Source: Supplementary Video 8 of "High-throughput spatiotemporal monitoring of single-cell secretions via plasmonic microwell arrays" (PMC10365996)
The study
The authors place single living cells in microwells on a gold film pierced with nanoholes and coated with receptors. Analyte binding at the surface changes the transmitted near-infrared light, which a camera records without labels.

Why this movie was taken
It is an independent test of a denser array (wells 100 µm across), imaged every 2 min, with one mouse hybridoma cell (anti-CD45.1, an IgG-producing line). For IgG detection the surface carries protein A/G. This is a computed map, not a direct picture of the cell; Supplementary Video 7 is the matching optical movie. Colour is the absolute change in pixel intensity since the first frame, background-corrected, from dark blue (0) to dark red (1500); the first frame is therefore blank by construction. Pixels occupied by the tracked cell are masked out, cumulatively over time. The dotted circle is not explained; it is probably the well border. Printed clock: 0 to 82 min. No scale bar.

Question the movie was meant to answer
Does signal from surface binding change around this cell, and if so when, where and how evenly?

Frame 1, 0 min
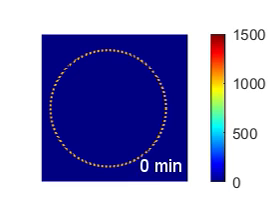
A single mouse hybridoma cell, a B cell–myeloma fusion that makes anti-CD45.1 IgG, sits in a 100 µm well whose probable border is the dotted circle. In such cells generally, antibody chains are folded and assembled in the endoplasmic reticulum, glycosylated through the Golgi and released by constitutive exocytosis, without needing a stimulus; human antibody-secreting cells release roughly 100–10,000 molecules per second (PMC12439162), and a hybridoma probably falls in that range. Here, protein A/G on the gold floor can capture IgG by its Fc region. Bound protein raises the local refractive index within the shallow sensing field of the nanoholes, so the map should report accumulated surface binding rather than free antibody or instantaneous secretion rate.

The experiment probes how release, diffusion and capture combine. Assuming a diffusion coefficient near 40 µm²/s, free IgG would cover the 50 µm from well centre to border in roughly 15–30 s, faster than the 2 min sampling, so any lasting gradient would probably reflect capture close to the source, or uneven receptors. Because the map shows absolute change, cell movement or drift could also contribute.

At 0 min the map is uniformly zero inside and outside the circle because this frame is its own reference. The cell may already be secreting, and earlier-bound IgG would be subtracted; neither its position nor its activity can be read yet.

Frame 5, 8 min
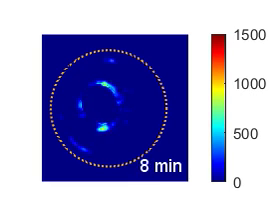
The first signal hugs the cell but probably comes largely from the cell moving off its starting spot rather than from accumulating IgG. By 2 min, patches line the margin of the masked, near-central footprint. One side then builds into a crescent that saturates the scale by 4–6 min, yet by 8 min it has shrunk to a spot near half scale. On the opposite side a patch appears at 6 min and becomes an arc by 8 min.

The matching optical recording (Supplementary Video 7) shows the cell shift about 2 µm away from the crescent and toward the new arc by 4 min, then return only partly. The retreating edge uncovers floor that the cell's dark body and bright fringe covered at 0 min, and the leading edge covers new floor; absolute change paints both as gain. Mouse IgG can leave protein A domains more readily than rabbit IgG (PMC3179157), but losing half of a saturated signal in 2 min still fits cell movement better. The growing mask may also have hidden part of the crescent, and some IgG could lie beneath this signal.

Elsewhere the floor stays near zero, apart from faint streaks near the border at 8 min, possibly drift. No lasting secretion halo is established yet.

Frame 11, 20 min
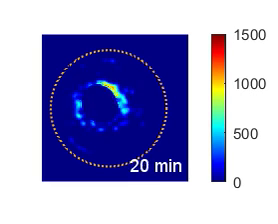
The cell's surroundings now hold a more persistent signal, the first pattern here that fits IgG building up on protein A/G. The arc on one flank stays in place from 8 to 20 min, lengthens along the margin and rises unsteadily from about half scale to roughly 1,000–1,100, while weaker patches join into a broken ring by 16–20 min. Captured antibody should last like this. Not all of it does: the spot left from the early crescent has largely faded by 14 min and another flank flickers, so cell-edge movement or masking probably still contributes.

The arc lies on the side toward which the cell shifted in the first minutes, and the optical recording shows that about 1.5 µm of this shift remains. Part of the arc's starting level is therefore probably displacement. From 14 to 20 min, however, the cell holds its place to within about 0.5 µm while signal around it rises, which displacement explains less well.

Most signal lies within about 8 µm of the masked footprint. Fast capture could explain this, with receptors binding IgG before it spreads. The lopsidedness could also mean polarised release, a closer cell–floor gap or uneven receptors; the map cannot separate these. The faint streaks near the border do not grow, so they give no sign of well-wide binding.

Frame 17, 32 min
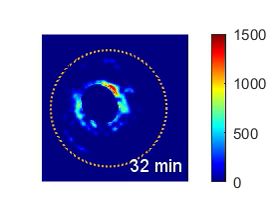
The cell's surroundings keep the same lopsided halo, probably because captured IgG remains where it bound, and accumulation is modest: the summed signal is about 40% higher at 32 than at 20 min. The strongest arc stays on the same flank and goes from about 1,000–1,100 at 20 min to roughly 1,300 at 32 min. Most of that gain is already present at 24 min, after which the peak wavers without a clear climb. The opposite flank becomes somewhat more continuous, at about 500–700.

At 22 min nearly the whole ring drops to little more than half strength, then overshoots its earlier level by 24 min. IgG on protein A/G should not leave and return that fast, and separate cell protrusions would be unlikely to change together. The optical recording shows no matching shift of cell or well and no refocus, so a small change in the subtracted background is more likely. Similar changes may explain some of the earlier unsteady rise.

The halo reaches only slightly farther, about 9 µm from the footprint, and the outer floor stays near zero, so binding, if that is the source, remains local. A thin line along the mask edge at 32 min could still be the cell margin.

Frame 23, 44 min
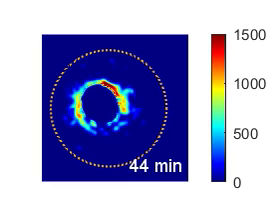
The surface around the cell now gains signal on several sides and keeps it, which is the strongest support so far for secreted IgG accumulating on protein A/G; the summed signal is about three-quarters higher than at 32 min. The main arc passes from roughly 1,300 to the 1,500 display limit, so further growth there may be hidden. The flank opposite rises from about 500–700 to about 1,000, and the stretch beside the arc gains similarly.

The gain is not steady: that opposite flank weakens at 36 min, then much of the ring brightens together at 38 min. Such a step probably includes a change in the subtracted background, because the optical recording shows neither refocus nor movement then, but the higher level largely holds through 44 min. The masked footprint barely grows and the cell itself stays put to within about half a micrometre, arguing against spreading or displacement as the main source.

Faint patches now reach about 13 µm out, a slight widening, while the streaks near the border fade, unlike captured IgG. Most of the floor remains near zero, so capture probably stays local and uneven.

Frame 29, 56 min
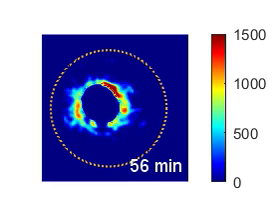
The cell's surroundings probably keep gaining captured IgG, now mainly by filling weak parts of the halo rather than raising its peaks. Beside the main arc, the weakest flank changes from broken patches near 500 at 44 min to a continuous band of roughly 600–900 by 56 min. Part of this is probably the cell margin: in the optical recording the cell moves about half a micrometre toward this flank at 50–52 min and is partly displaced again at 56 min, and the masked footprint rounds out slightly here around 50 min. The opposite flank fills in outward but stays near 1,000–1,200 at its brightest, while the main arc remains at the display limit, where further binding cannot be seen.

Much of the ring dims at 46, 50 and 54 min and recovers within a frame or two, too fast and too synchronous for IgG leaving and rebinding; comparing only bright frames would exaggerate accumulation. Most signal still lies within about 15 µm of the footprint, with a near-zero outer floor, consistent with local capture. Uneven release and uneven receptors remain indistinguishable.

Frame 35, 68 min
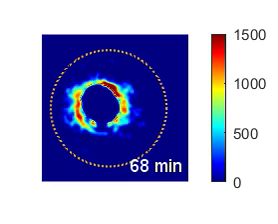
The halo around the cell probably continues to gain captured IgG, most clearly on the flank opposite the main arc. There, separate patches near 1,000–1,200 at 56 min join into a longer band reaching about 1,300–1,350. Most of this rise is present by 62–66 min, and the masked footprint barely changes, so outward spreading of the cell is a weak explanation.

Much of the ring still dips together at 60 and 64 min, without any refocus or joint movement in the optical recording, so probably from background correction. Yet this flank is stronger in the second dip than in the first, so its gain does not depend on choosing bright frames. The main arc returns to the display limit between dips, hiding any further growth.

Other margins follow the cell rather than stable capture: one small spot flares at 58 min, when the cell has shifted about 0.4 µm to that side, and then subsides; another stretch fades while the cell sits slightly away from it and returns by 68 min as the cell moves back. The halo hardly widens, and the outer floor stays near zero, so detectable binding remains local and uneven.

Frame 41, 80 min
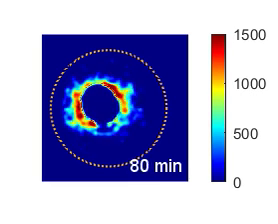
The cell's surroundings probably still gain captured IgG, most clearly on the flank opposite the main arc. This flank goes from about 1,300–1,350 at 68 min to 1,400 or more in places at 80 min. It wavers on the way, dropping at 74 min, so its net gain is modest. At the flank's end, a separate spot near 900 flares to about 1,400 at 72 min, falls back to about 1,000 at 74 min, then climbs again, mostly between 74 and 78 min, fuses with the band and reaches the display limit. In the optical recording the cell moves about 0.4 µm toward this spot between 76 and 80 min, so its shifting margin probably contributes.

The margin across the gap from this spot flares to about 1,400 at 70 min, as the cell leans about half a micrometre that way, subsides, partly returns at 74 min and ends near 600–800: cell-edge movement, not stable capture. Farther out, a weak arc near 400–500 now bridges the two flanks, almost closing the halo.

The summed signal is about 20% above its 68 min level, but this was reached by 72 min and has only scattered since; the scatter is too large to tell a plateau from continued slow gain. The main arc remains saturated, and the outer floor stays near zero, so detectable binding is still local and uneven.

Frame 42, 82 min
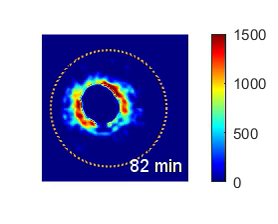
The system shows no clear new accumulation in these last 2 min. The halo persists around an unchanged masked footprint, as captured IgG should, but it is redistributed by amounts typical of frame-to-frame flicker, and its sum slips by about 5%. The lower stretch of the main arc rises from roughly 1,000–1,100 to 1,300, while its outer shoulder weakens. On the opposite flank, one end falls from about 1,200 to 950, and the spot that had just reached the display limit slips to about 1,300–1,400. Neighbouring areas moving in opposite directions suggest small shifts of the cell margin or image alignment rather than IgG leaving, so the flank's gain by 80 min now looks less secure.

Over 82 min, the lasting, slowly filling halo is best explained by secreted IgG binding near the cell, unevenly and without detectable spread to the outer floor. The optical recording supports this: after its early shift the cell stays within roughly half a micrometre of one place while the halo grows several-fold. A non-secreting cell in the same study (Supplementary Video 10) leaves only small, transient spots over 220 min, although it was mapped on another scale with slower sampling. Movement still shapes the innermost rim, and saturation hides whether the main arc has levelled off.

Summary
A hybridoma cell makes and releases IgG, and protein A/G on the floor can hold it by its Fc region, so the map should report the running balance of release, diffusion and capture. Signal hugged the cell from 2 min, but a crescent that saturated by 4–6 min had collapsed by 8 min; Supplementary Video 7 shows the cell moving about 2 µm off that spot, so this was cell movement rather than antibody. From 8 to 20 min a lasting arc formed on one flank, reaching roughly 1,000–1,100. By 44 min this arc was at the 1,500 display limit and the opposite flank was near 1,000. Weaker sectors filled in by 56–68 min, and the opposite flank reached about 1,300–1,400 by 68–80 min. The lit area grew from about 3% of the floor at 8 min to 7% at 20, 16% at 44 and 25% at 80 min, and summed signal rose roughly in proportion to time. At 82 min the halo persisted without a clear further gain. Abrupt ring-wide dips, as at 22, 46 and 60 min, have no matching refocus or movement in Video 7 and probably come from background subtraction. The signal stayed mostly within about 16 µm of the masked footprint and is best explained by locally captured IgG.

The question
The movie answers this largely. Signal does change around the cell: it is patchy from 2 min, persistent on one flank from 8–20 min (20 min frame), clearly stronger on several sides by 44 min, and more continuous at 68 and 82 min. It stays close to the cell and is uneven throughout, while the outer floor remains near zero. When secretion began cannot be read, because earlier binding is subtracted. Absolute change hides the sign, and cell movement does mimic binding at the margin. But after about 14 min the cell stays within roughly half a micrometre of one place while the halo grows several-fold, and the non-secreting cell of Supplementary Video 10 never lights more than about 0.2% of its well in 220 min, although it was mapped on a different scale with slower sampling. Binding is therefore the better cause, though not proven here. Saturation hides any plateau in the main arc, and after 72 min scatter hides one in the total.

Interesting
The strongest arc keeps the same flank from 20 to 82 min. It is also the side toward which the cell shifted in the first minutes, so part of its starting level is probably displacement. Its later growth could mean release mainly on that side, or a different membrane–floor gap or receptor density. I have low confidence in polarised release. Imaging the Golgi and centrosome, then flooding the same well with known IgG, would help separate these.

The halo spreads only slowly, from about 8 µm beyond the footprint at 20 min to about 16 µm at 80 min, although free IgG should reach the border in well under a minute. Capture near the source probably outpaces escape, and sites may fill from the cell outward; distant binding could also lie below detection. On a related platform, IgM from a hybridoma was captured about 10 µm from the cell at 2 h and about 30 µm at 6 h (PMC12021086). Moderate confidence. Varying receptor density, blocking protein A/G and stopping secretion with brefeldin A would test this.

Brief flares at the inner rim, as at 58 and 70 min, follow sub-micrometre shifts of the cell toward the flaring side, most clearly on the flank beside the lower end of the main arc. The masked footprint, about 32–35 µm across if the circle is the 100 µm border, is wide from the start in Video 7 because its outline takes in the cell's bright optical fringe; the cell wandered only about 2 µm, so wandering is not the main reason. Moderate confidence. A membrane dye would show the true contact area and how much of the rim is cell.

